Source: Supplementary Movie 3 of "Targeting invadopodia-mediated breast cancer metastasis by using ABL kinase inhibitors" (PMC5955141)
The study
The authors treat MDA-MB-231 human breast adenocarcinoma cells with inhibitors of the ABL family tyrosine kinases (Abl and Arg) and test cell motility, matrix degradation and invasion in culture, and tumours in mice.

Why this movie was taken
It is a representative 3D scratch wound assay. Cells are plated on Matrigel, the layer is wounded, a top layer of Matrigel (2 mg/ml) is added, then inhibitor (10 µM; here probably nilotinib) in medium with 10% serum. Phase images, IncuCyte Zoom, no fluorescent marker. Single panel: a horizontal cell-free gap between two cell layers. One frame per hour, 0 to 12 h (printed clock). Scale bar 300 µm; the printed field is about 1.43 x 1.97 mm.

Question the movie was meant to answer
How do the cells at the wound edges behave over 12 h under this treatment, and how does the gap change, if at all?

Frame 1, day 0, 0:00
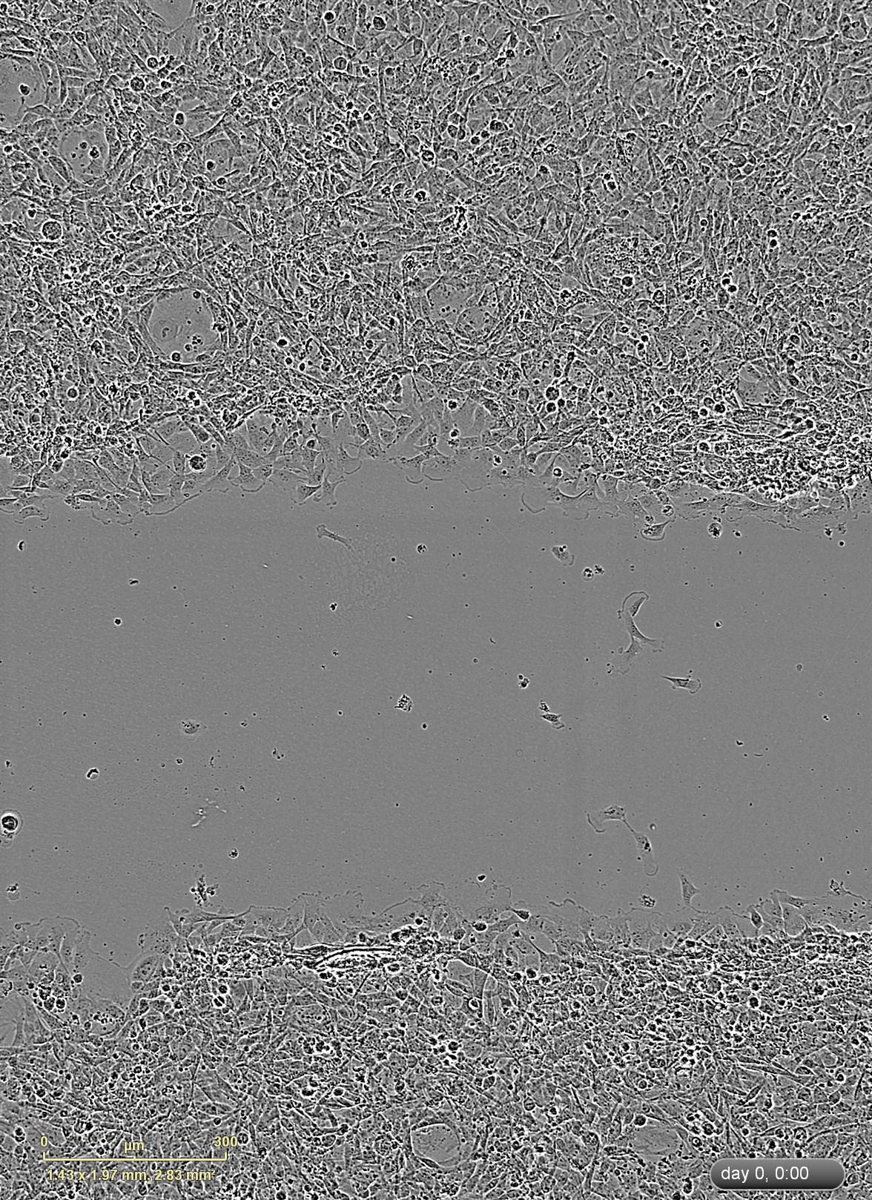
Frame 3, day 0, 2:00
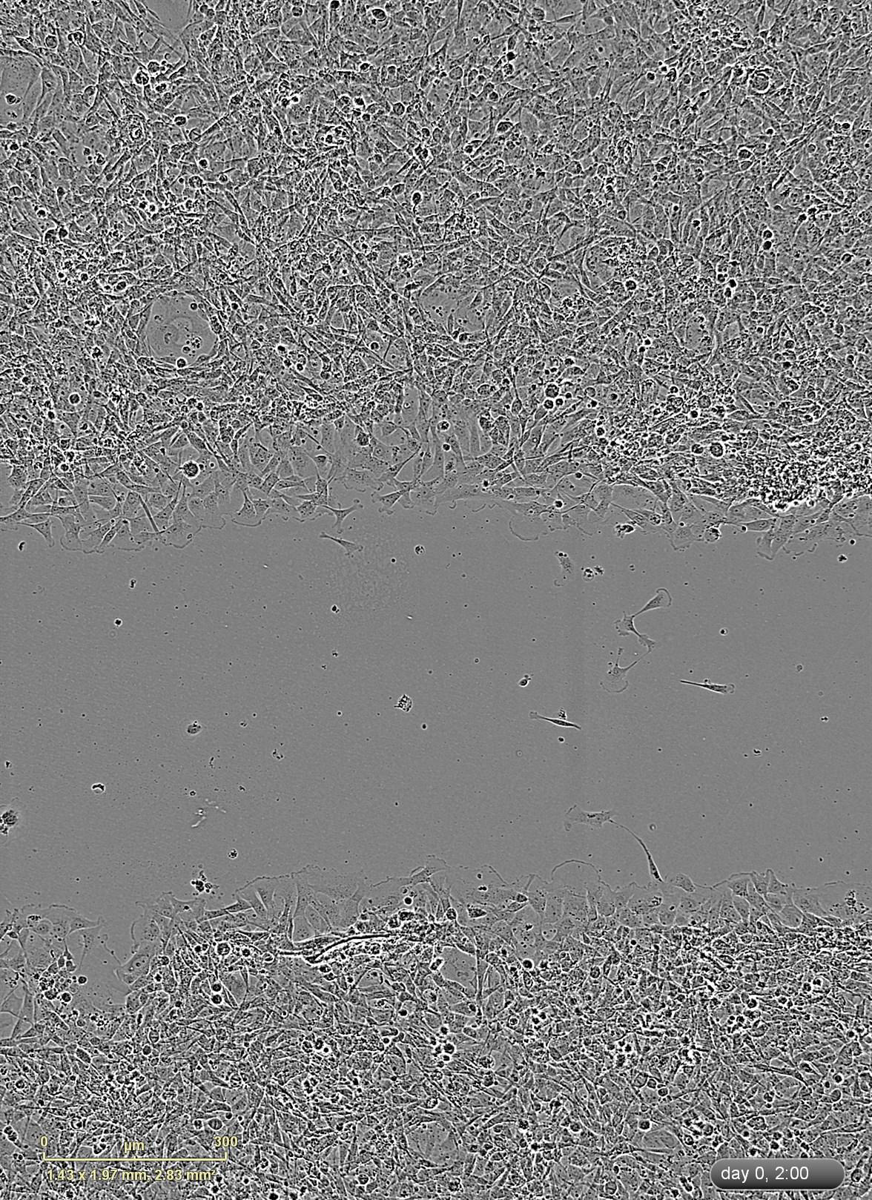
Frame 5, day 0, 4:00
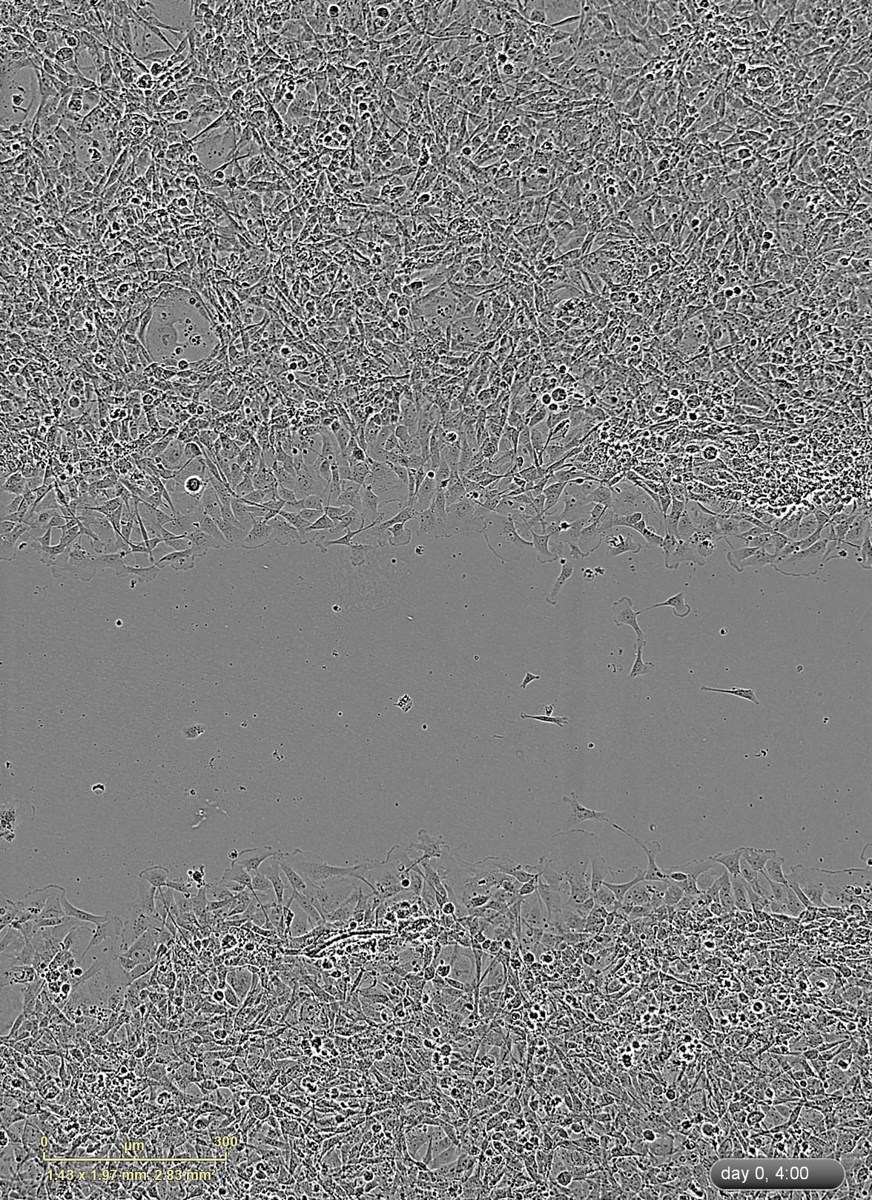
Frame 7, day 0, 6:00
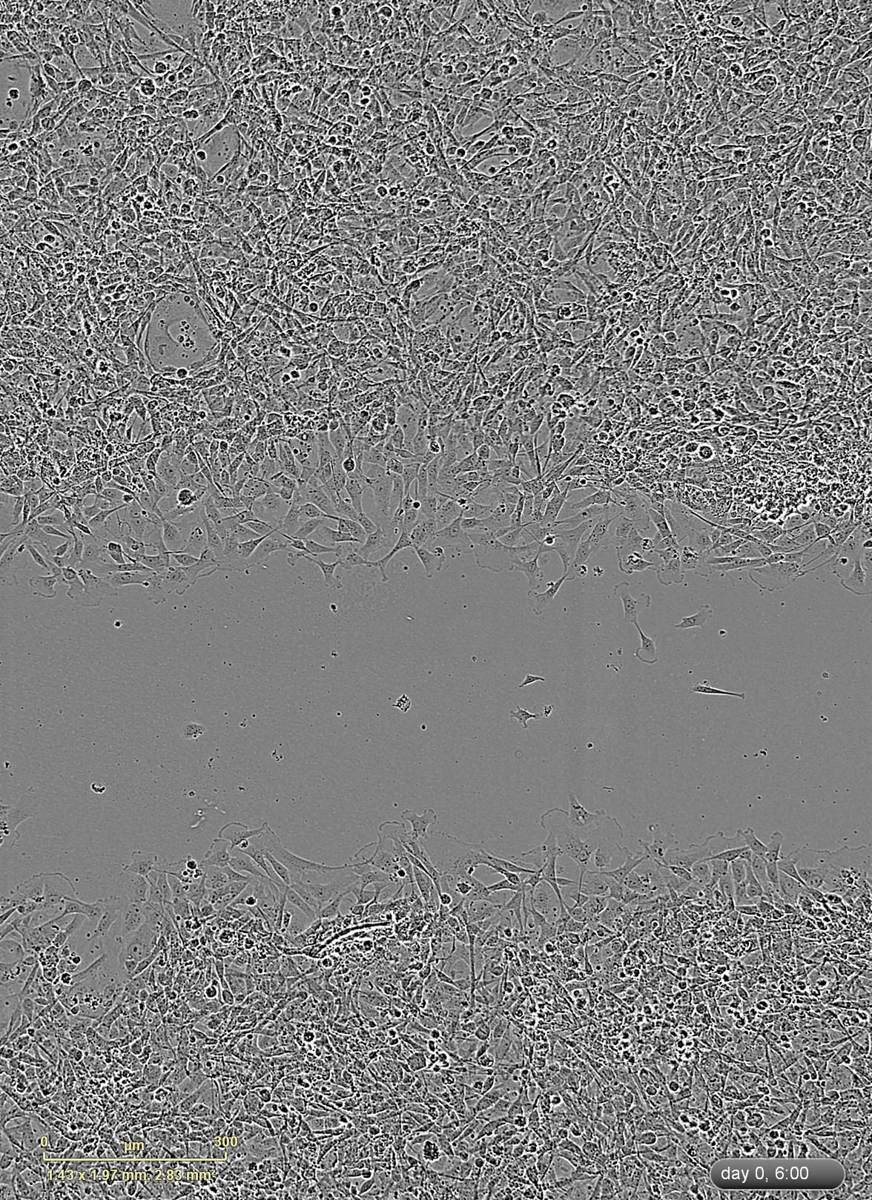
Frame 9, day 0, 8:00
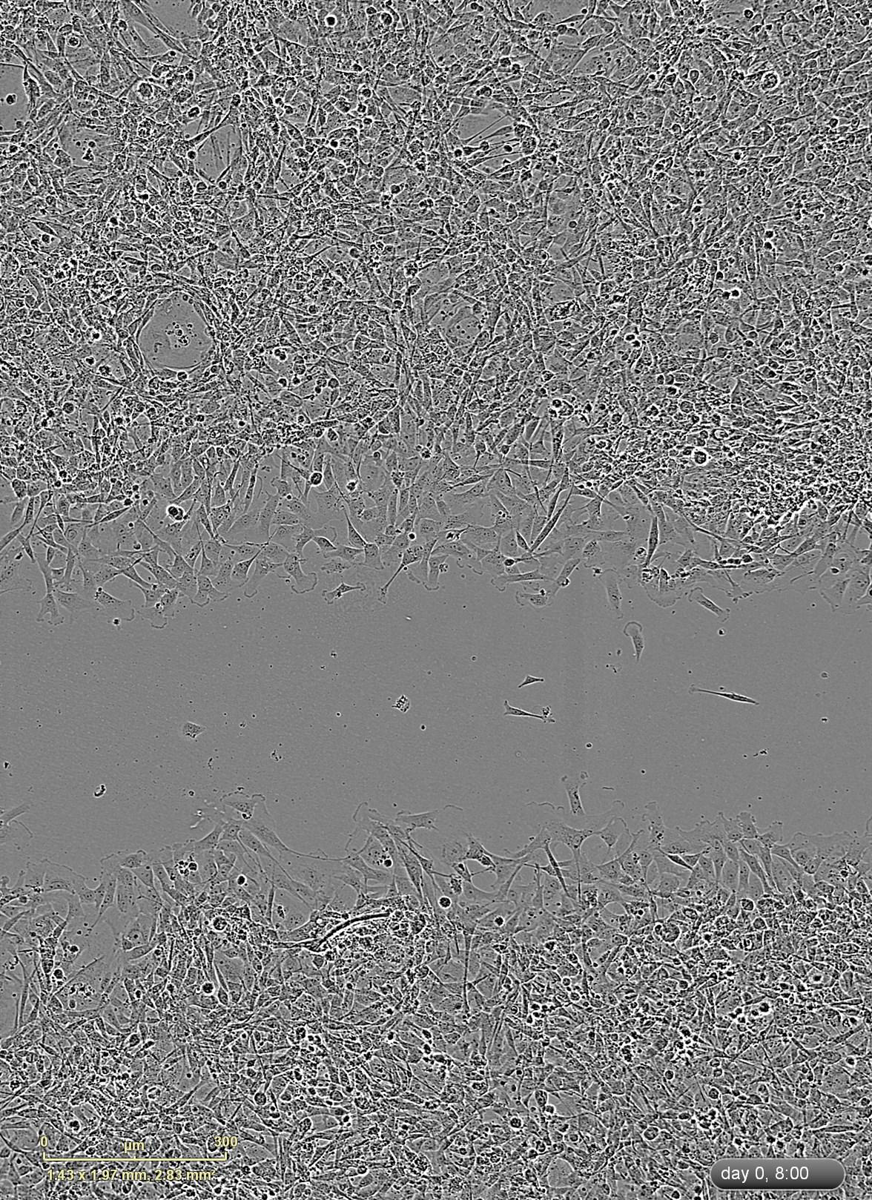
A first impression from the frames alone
Passive-looking bodies deep in the layer drift toward the wound while debris in the gap stays fixed. Seen: the rounded pair and the rounded cluster stay recognisable through all 13 frames, and both end about 30 µm (estimated by eye) closer to the wound. The large clear flat patch shifts the same way by roughly 15-20 µm. The granular body and the small paired debris in the gap stay put, which argues against stage drift. Inference: the dense layer is not just a static reservoir that sheds cells from its edge. Several hundred µm of it creeps forward together, far more slowly than the front (about 170 µm in 12 h). That suggests forces transmitted through cell contacts or shared matrix, even in cells with little E-cadherin. The notes describe only edge crawling and a slow ridge.

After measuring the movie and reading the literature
Cells far behind a wound creep forward too
In this one movie of a scratched layer of breast cancer cells, the layer creeps towards the gap as far as about 400 µm behind its edge, ever more slowly with distance; the three other movies of the paper show the same over a shorter depth, and the cause is untested.

The mechanism cannot be tested here: there are no beads under the layer, no force maps, no contact or myosin blockade and one well per treatment. What follows is about motion.

The first reader saw rounded bodies and a clear patch deep in the upper layer drift towards the wound while gap debris stayed still. That is right for 3 of 3 named objects: about 33, 28 and 13-18 µm. A fourth, deeper pair hardly moved, and the named pair moved more than the layer around it. The image itself shifts only about 3 µm.

To avoid hand-picking I measured the whole layer. In the upper layer 12 h drift is 24 µm at 160-240 µm behind the original edge, 20 at 240-320, 13 at 320-400, 9 at 400-500 and 1 beyond. Some far bands in other movies read -5 to +7 µm, so I take 5 µm as the floor: drift to 400 µm is clear and to 500 tentative. Known added shifts were recovered within about 1 µm in this movie. The lower layer moves the opposite way in the image, also towards the wound, which rules out stage drift. A second method agrees at 240-400 µm but not in two other bands and is itself biased.

At 160-240 µm, 8 of 8 edges in 4 of 4 movies drift towards the wound. At 320-400 µm only 1 of 4 upper layers does. Graded creep is therefore general to these four wells; the great depth belongs to this one, and I do not read it as a nilotinib effect.

So the dense layer is not a static reservoir. Whether force passes through contacts is not shown. Speed fluctuations are correlated over only about 100 µm, which speaks against a stiff sheet. Cells spreading individually into space, or recoil of tissue bunched by the scratch, could give much the same profile. A late rise in the deepest main band hints at inward spread, but the neighbouring band and two other movies do not support it. Gap debris gives no sign of gel motion, but few specks lie near the edges. The patch is perhaps a giant flat cell, not a passive marker (inference).

The paper's Fig 5, text and supplement report only edges and closure. The nearest work opened, PMC4109844, already describes backward-spreading motion in mammary tumour cell wounds. PMC5990758 has the velocity profile, and PMC3935829 calls MDA-MB-231 wound migration individual. What remains is a depth profile for this line under Matrigel: a modest new case.

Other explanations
1. Stage drift or magnification change. Excluded as the main cause (under 3%): both layers move towards the gap in opposite image directions, drift is greatest near the gap, and debris is still.

2. Gel carried forward. About 10%. Against: gap debris shows no motion. But only 5 specks lie near the upper edge in main, followed about 3 h, and gel under the dense layer is unseen. Not excluded there.

3. Independent cells biased towards free space, without force transmission. About 35% as the main cause; it overlaps with the favoured description. For: short correlation length, mesenchymal cells. Against: median and ensemble peak agree in main, so most texture shifts, and the patch moves as a unit. Neither excludes it.

4. Recoil or relaxation of tissue bunched by the scratch. About 30% as a contributor. For: in main the bands to 295 µm are fastest in the first 4 h, and the margin is bunched. Against: main at 410-574 µm does not decay, weakly.

5. Selection of moving objects by eye. Explains the size for the pair, not the effect: whole-layer PIV finds drift without selection.

6. The patch as a passive marker. Doubtful: it holds a ring about 40 µm wide with a comma-shaped body, more like a giant flat cell (inference from one object).

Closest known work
Nearest: PMC4109844 (opened, excerpts). Scratch wounds of DA3 mammary tumour and MDCK cells; coordination, acceleration and stretching spread backward from the edge. Same: motion of a tumour cell layer behind the wound edge, graded with depth. Different: lines, HGF/SF, no Matrigel overlay or ABL inhibitors. Left as new: only a depth profile for MDA-MB-231 under Matrigel.

PMC5990758 (opened, excerpts). Monolayer velocity falls to zero far from the front; density sets velocity. Same: profile. Different: cohesive monolayer on strips, no gel.

PMC3935829 (opened, excerpts). Control MDA-MB-231 in a gap assay move individually and at random; myoferlin loss makes them collective. Same: line and gap assay. Different: single-cell tracks, no depth profile.

PMC4904410 (abstract only). Imatinib and nilotinib increase glioblastoma invasion. Different: no depth analysis.

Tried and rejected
First PIV run gave no output and was replaced by an FFT version. Strict 3 h tracks of round bodies kept almost none: uninformative. Looser 1 h links support drift at 240-400 µm in main but not at 120-240 or 400-550 upper, and have a far-field bias. NCC tracks of named objects are low in quality, used for sign only. Gel motion sought in gap debris, not found, but few specks lie near the edges. Inward wave in time: not consistent across bands or movies. Drug comparison rejected, no replicates.

